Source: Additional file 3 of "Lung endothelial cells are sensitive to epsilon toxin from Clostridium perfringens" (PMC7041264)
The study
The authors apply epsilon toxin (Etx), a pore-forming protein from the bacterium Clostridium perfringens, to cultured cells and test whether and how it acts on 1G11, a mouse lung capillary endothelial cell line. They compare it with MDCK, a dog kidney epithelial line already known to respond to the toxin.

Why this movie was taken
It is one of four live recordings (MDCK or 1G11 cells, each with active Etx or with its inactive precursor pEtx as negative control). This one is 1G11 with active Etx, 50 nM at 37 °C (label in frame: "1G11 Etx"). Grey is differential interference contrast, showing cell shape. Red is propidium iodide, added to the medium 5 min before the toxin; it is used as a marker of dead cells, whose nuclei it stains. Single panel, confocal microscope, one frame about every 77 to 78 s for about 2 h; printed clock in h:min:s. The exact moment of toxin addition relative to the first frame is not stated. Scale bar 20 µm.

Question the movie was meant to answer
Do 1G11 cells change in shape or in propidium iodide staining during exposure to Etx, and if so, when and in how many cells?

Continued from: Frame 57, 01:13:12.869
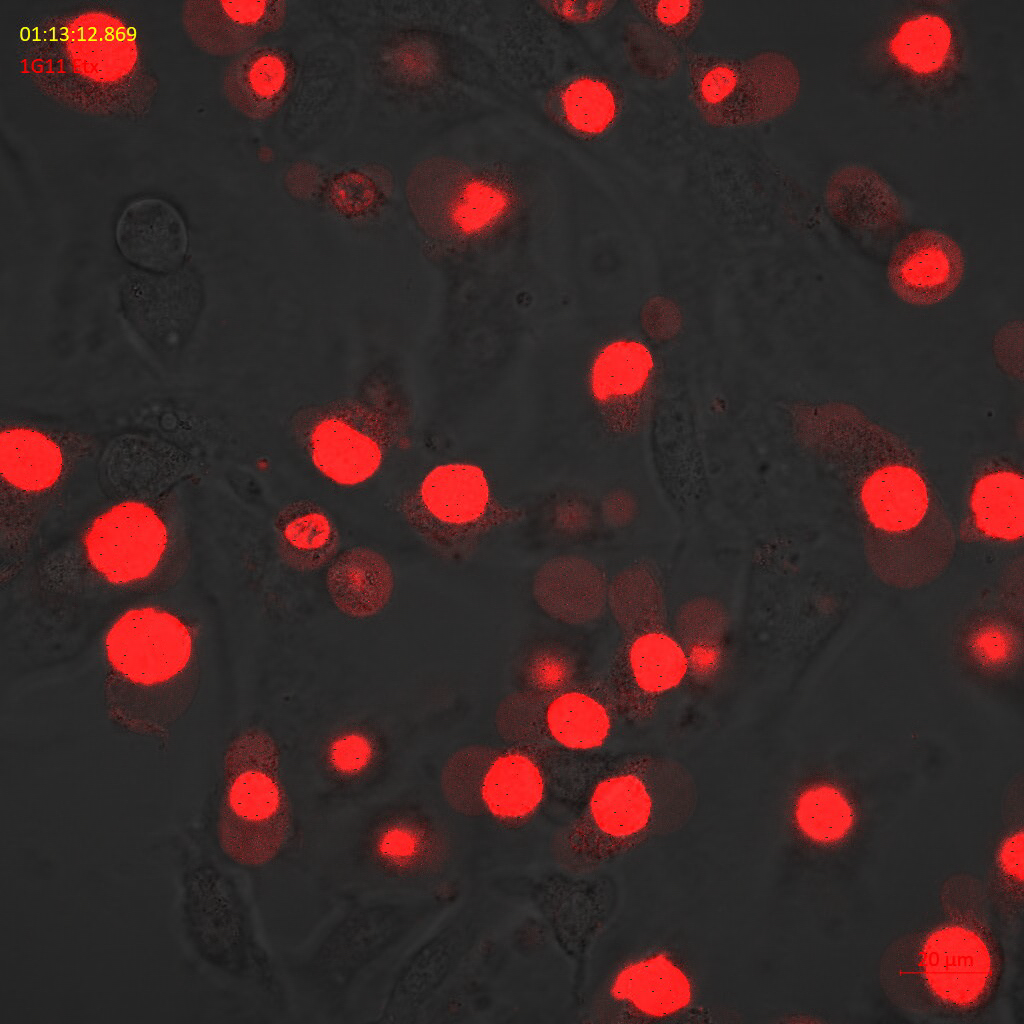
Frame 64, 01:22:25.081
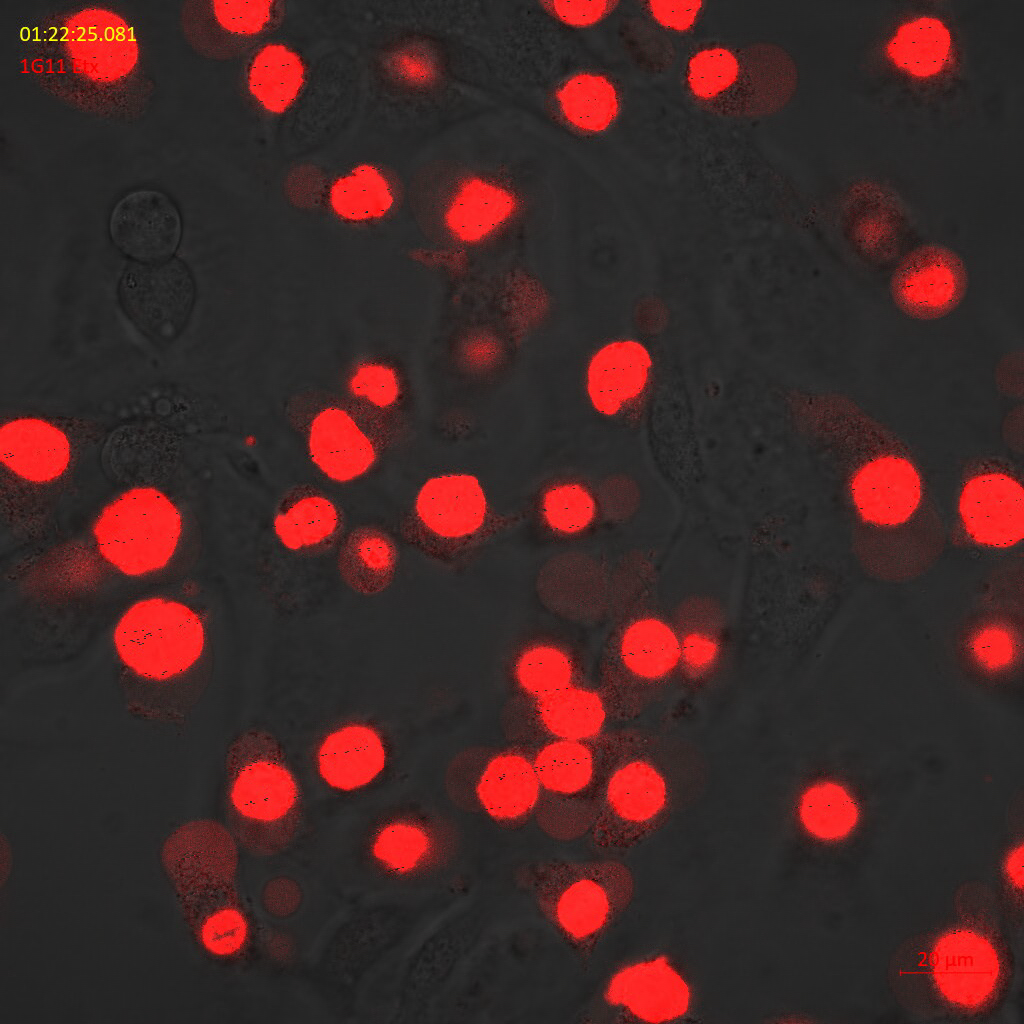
Lysis is now reaching the late-responding endothelial cells, bringing intensely stained nuclei from nearly 30 to about 36. A granular cell wedged among lysed neighbours and another near the lower margin each show a stained nuclear rim by 76 min, dark nucleolus-like gaps by 77-78, and a solid nucleus soon after. A granular spindle cell follows, from faint dye at 78 min to an almost filled nucleus at 82, with a balloon about 16 µm wide at its far end. The final collapse thus takes only minutes in these cells, however long they resisted, which suggests a threshold of pore damage or ion imbalance.

A broad flat cell fails more gradually: dye shows at its edges from 75 min, spreads through its cytoplasm, and brightens its nucleus steadily to 82 min as one side bulges. Another cell at the margin holds only diffuse dye. Recently stained nuclei widen most, one from about 8 to 14 µm, though focus contributes, while those stained earlier grow by little. Some balloons pale while nuclei stay bright, consistent with leaking cytoplasmic contents while dye stays DNA-bound, though bleaching is possible. The joined pair that includes the former dome still excludes dye, and its second cell has become more compact.

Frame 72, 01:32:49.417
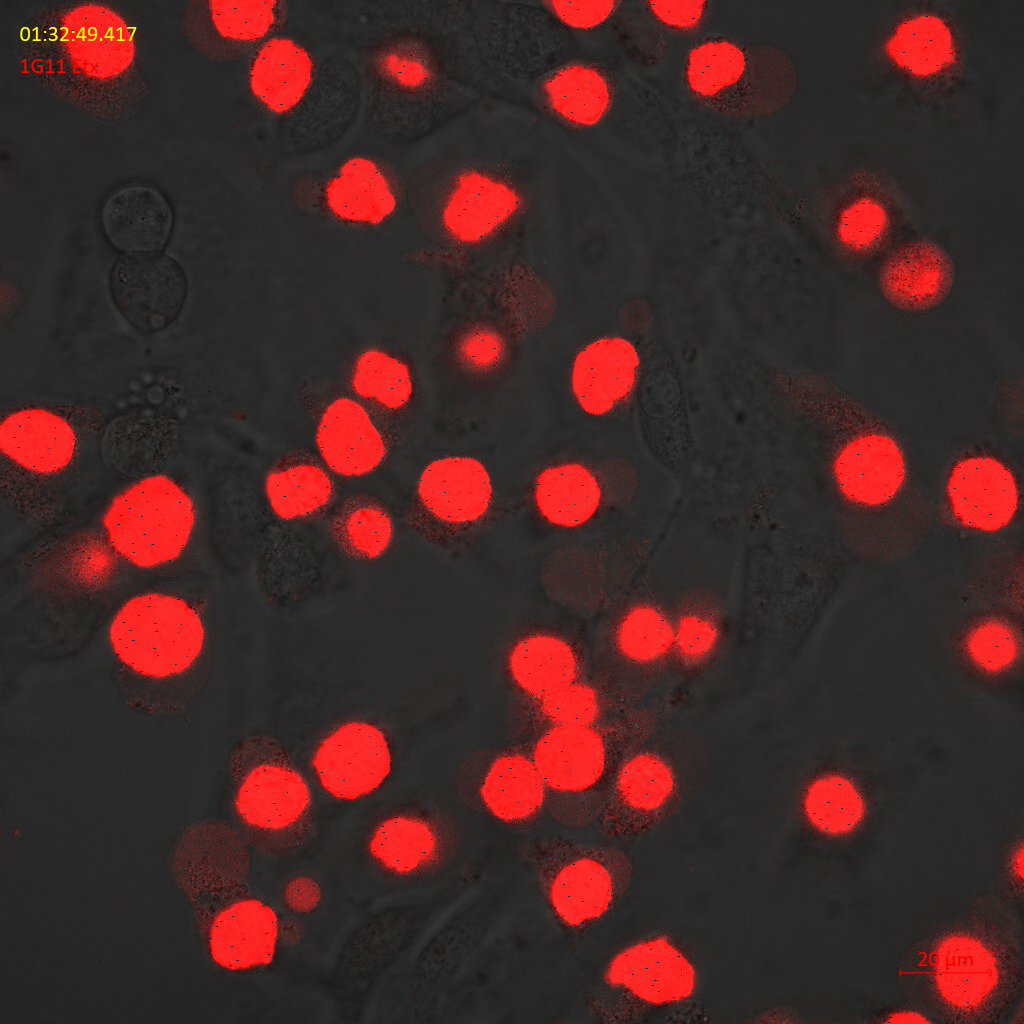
The wave of new lysis is slowing before it has claimed every cell: only a handful of additional nuclei stain intensely in about 10 min, bringing the total to roughly 39, while some 15 cells still exclude dye. The clearest late case, beside the rounded bright cell near one margin, turns from diffuse dye to a compact stained nucleus by about 86 min. The small round cell in the central group fills its nucleus more gradually, so the final step is not equally fast in every cell.

Lysed nuclei keep expanding. The granular spindle cell's nucleus loses its dark gap by 86 min and widens from about 10 to 15 µm, probably as chromatin decondenses and swells, while some others barely change, which argues against saturation alone. Several balloons pale further while nuclei stay bright, again fitting cytoplasmic leakage.

The two rounded, joined cells and several flat cells still exclude dye. A thin flat cell has shrunk and gathered into a cluster of clear, bleb-like vesicles without staining, and the granular cell it touches, like another that has become more compact, remains largely unstained. Shape change alone therefore does not mark lysis. Survivors may bind less toxin or repair pores better.

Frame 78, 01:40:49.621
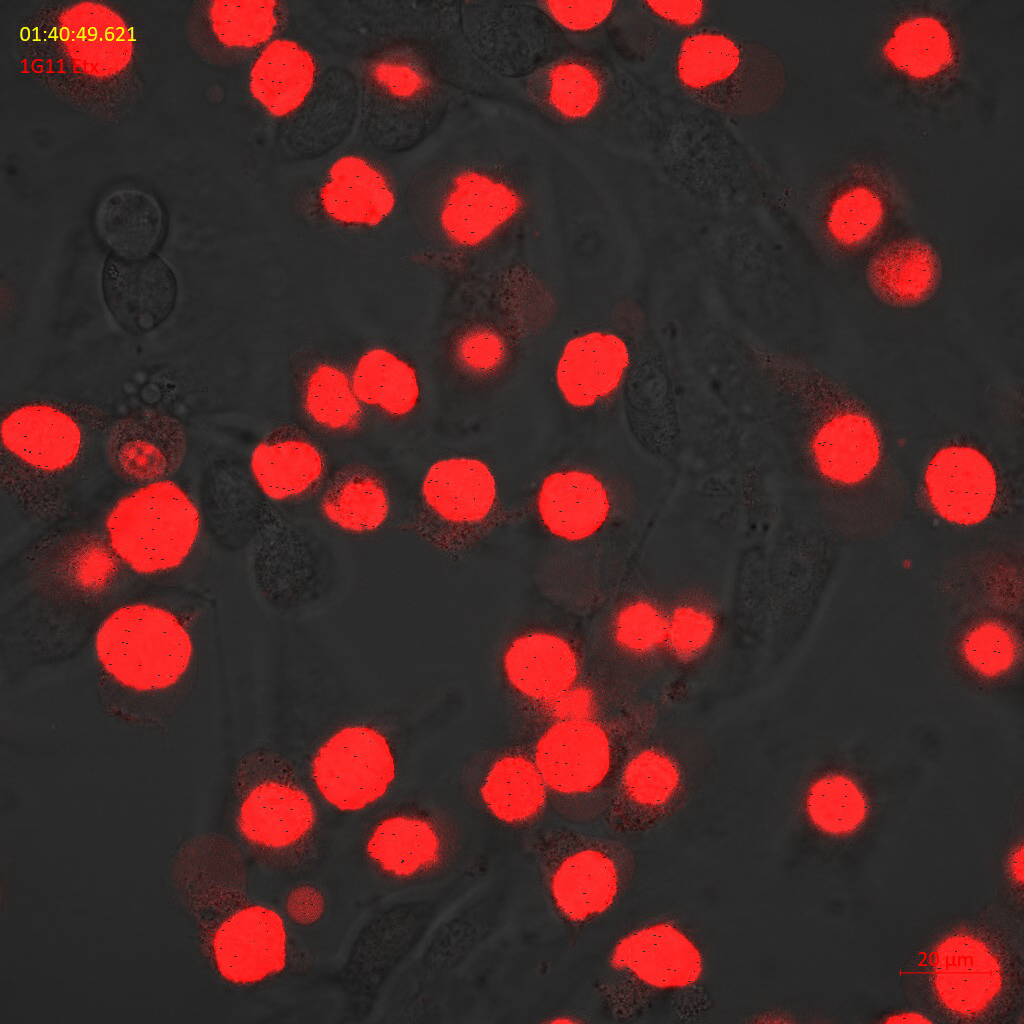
Only one endothelial cell clearly starts to lose its barrier in these 8 min: the granular cell beside the clustered blebs. Dye is barely detectable in it at about 95 min. By 97 min it fills the cytoplasm and outlines the nucleus, and by 101 min it has gathered in bright patches inside the nucleus, probably nucleoli or dense chromatin. The clustered blebs belong to the thin neighbouring cell and stay almost undyed while they touch a lysing cell. The neighbour may still be sealed, or its vesicles may hold too little RNA to stain; either way, contact does not pass the failure on.

Among cells already lysed, the small round nucleus in the central group fills out from about 9-10 to 12 µm and then stops growing, so continued swelling is modest and mixed with focus. Its oval neighbour shifts by almost 10 µm, probably drifting passively after losing adhesion.

The rounded joined pair, the compact granular cell and several flat cells still exclude dye, so a resistant minority persists.

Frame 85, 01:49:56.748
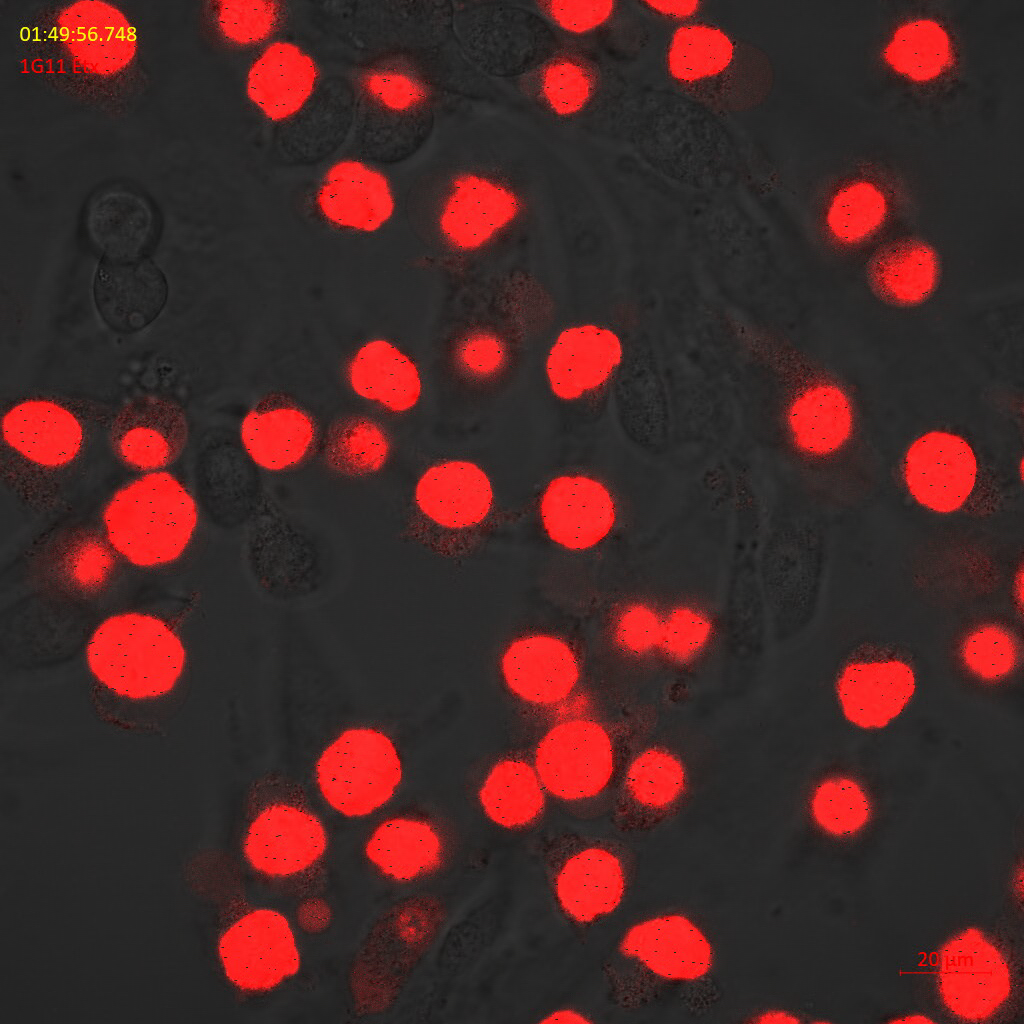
Lysis continues in only a few holdouts, while detachment of dead endothelial cells now changes the field more. The granular cell beside the clustered blebs completes its sequence: bright internal patches merge into a solidly stained nucleus by about 105-107 min, and that nucleus stays about 10 µm wide, so swelling has not yet followed. A flat cell near the lower margin, unstained at 101 min, carries faint dye by 106 min and nuclear spots by 107, and by 110 min its nucleus is outlined and filled with bright patches. Its apparent resistance was at least partly delay.

One of two adjacent stained nuclei in the central group blurs and is gone by 103 min, probably lifted off by lost adhesion rather than cleared of dye. Another appears fully stained in open space between 107 and 109 min, almost certainly a loose dead cell settling in, not a new lysis. Counts of stained nuclei therefore no longer equal lysis events. Several others drift, one by about 12 µm.

The rounded pair, compact granular cell and some flat cells still exclude dye.

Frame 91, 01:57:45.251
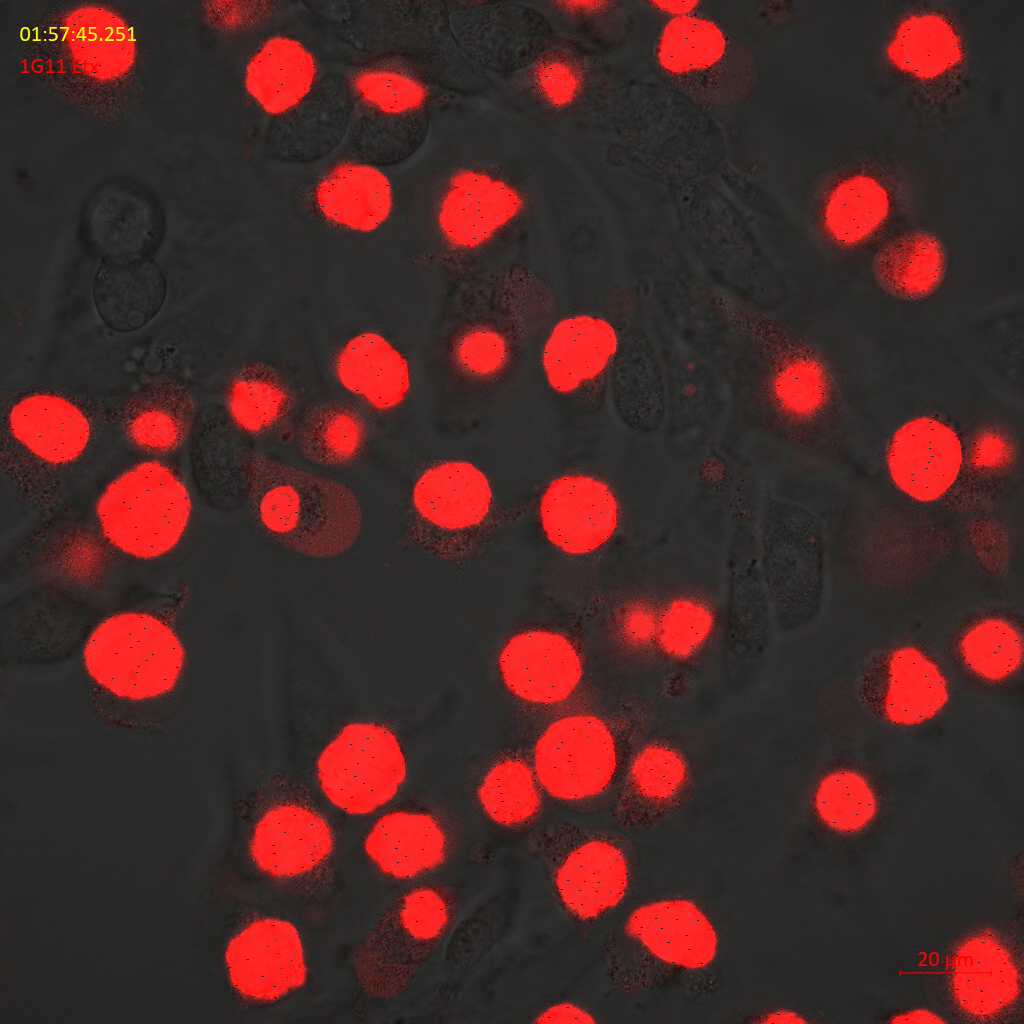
The compact granular cell, my example of shape change without lysis, now fails, so its apparent resistance was delay. Dye is barely detectable in it at 111 min. By 112.5 min faint stain outlines its nucleus, and by 114 min the nucleus is patchy and a smooth balloon, eventually about 18 µm wide, is already rising, so swelling and nuclear staining go together here. Its nucleus is solid by 118 min but only about 9 µm across, compact as in other freshly lysed cells. The balloon is thinly dyed, probably by diluted cytoplasmic RNA. The flat cell near the lower margin also completes the sequence, its nucleus filling by about 112.5 min.

Elsewhere dead cells loosen. One lysed cell turns, its nucleus shifting about 8 µm, and several stained nuclei blur or dim, more likely lifting out of focus than losing dye. A bright body appearing at the field edge probably drifted in.

About a dozen cells still exclude dye: the rounded pair, a second pair of rounded cells partly covered by a dead one, and several flat cells. With holdouts failing this late, they may be slow to respond rather than insensitive.

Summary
Etx is known from other sensitive cells to bind MAL and assemble heptameric pores in the plasma membrane (PMC4439126); pores, toxin and ions are not visible here. What the movie shows is 1G11 cells losing their barrier one by one. At the start they are mostly spread and exclude propidium iodide. By 16-47 min many contract, shorten their processes and round up, and faint dye appears over the bodies of a minority from about 18-20 min. Isolated bodies stain intensely from 29 min, but these early ones are beaded processes, balloons or fragments without a visible nucleus. From about 48 min nuclei fill: roughly 17 by 64 min, nearly 30 by 73, about 36 by 82 and about 39 by 93. A typical cell goes from faint cytoplasmic dye to a stained nuclear rim and patches, then a solid nucleus, within about 3-7 min, often with a smooth balloon. This fits osmotic swelling and necrotic lysis better than classical apoptosis. New lysis then slows, dead cells drift or detach, and late holdouts fail up to about 118 min. About a dozen cells, including two rounded pairs and several flat cells, still exclude dye at the end.

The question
Yes, 1G11 cells change in both shape and staining. Rounding is plain by 47:10, before nuclei stain intensely. Strong nuclear staining with balloons is widespread at 01:04:06, affects most cells in the field by 01:32:49 (about 39 stained against some 15 not), and reaches a further holdout at 01:57:45. The movie answers clearly whether and roughly when these changes occur, but only approximately in how many cells: cells overlap, drift, lift off and enter the field, and fragments also stain. Times run from the first frame, not from toxin addition. In the paper's companion recording of 1G11 with pEtx, no cell fills its nucleus and the faint dye never builds up over the same time, so imaging alone or dye exposure does not explain the staining. That recording gradually loses focus, so it controls less well for the contraction.

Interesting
1. Lysis is asynchronous, yet the final step usually takes minutes, even in late cells. This may mean a damage threshold reached at different times because toxin receptor or membrane repair varies. The pattern is clear; the cause is a guess. In living mice, labelled Etx was not seen to bind lung microvessels (PMC6867657), so what it binds on this lung line is a real question. Labelled Etx, a MAL reporter and calcium imaging in the same cells would test it.

2. Cells retract and leak faintly before their nuclei stain: the central spindle cell rounds up by 47 min and has a filled nucleus by 55. Faint dye can persist for 20-30 min before collapse, as in the oval pair. Endothelium might therefore leak before its cells die. I am moderately sure of the order, but normal motility and division contribute to the shape change. Electrical resistance and junction imaging alongside dye uptake, with a sharply focused pEtx control and a myosin inhibitor, would test it.

3. Many nuclei start compact and widen after lysis, one from about 9 to 15 µm within 10 min and to 19 µm by the end. Chromatin may decondense as ions equilibrate. The widening persists whichever brightness cut-off is used, and nuclei that stained earlier or later grow on their own schedules, so saturation alone does not explain it, but flattening or focus could contribute and some nuclei barely change. Unsaturated three-dimensional imaging of labelled histone and lamin, with altered external ions, would test it.

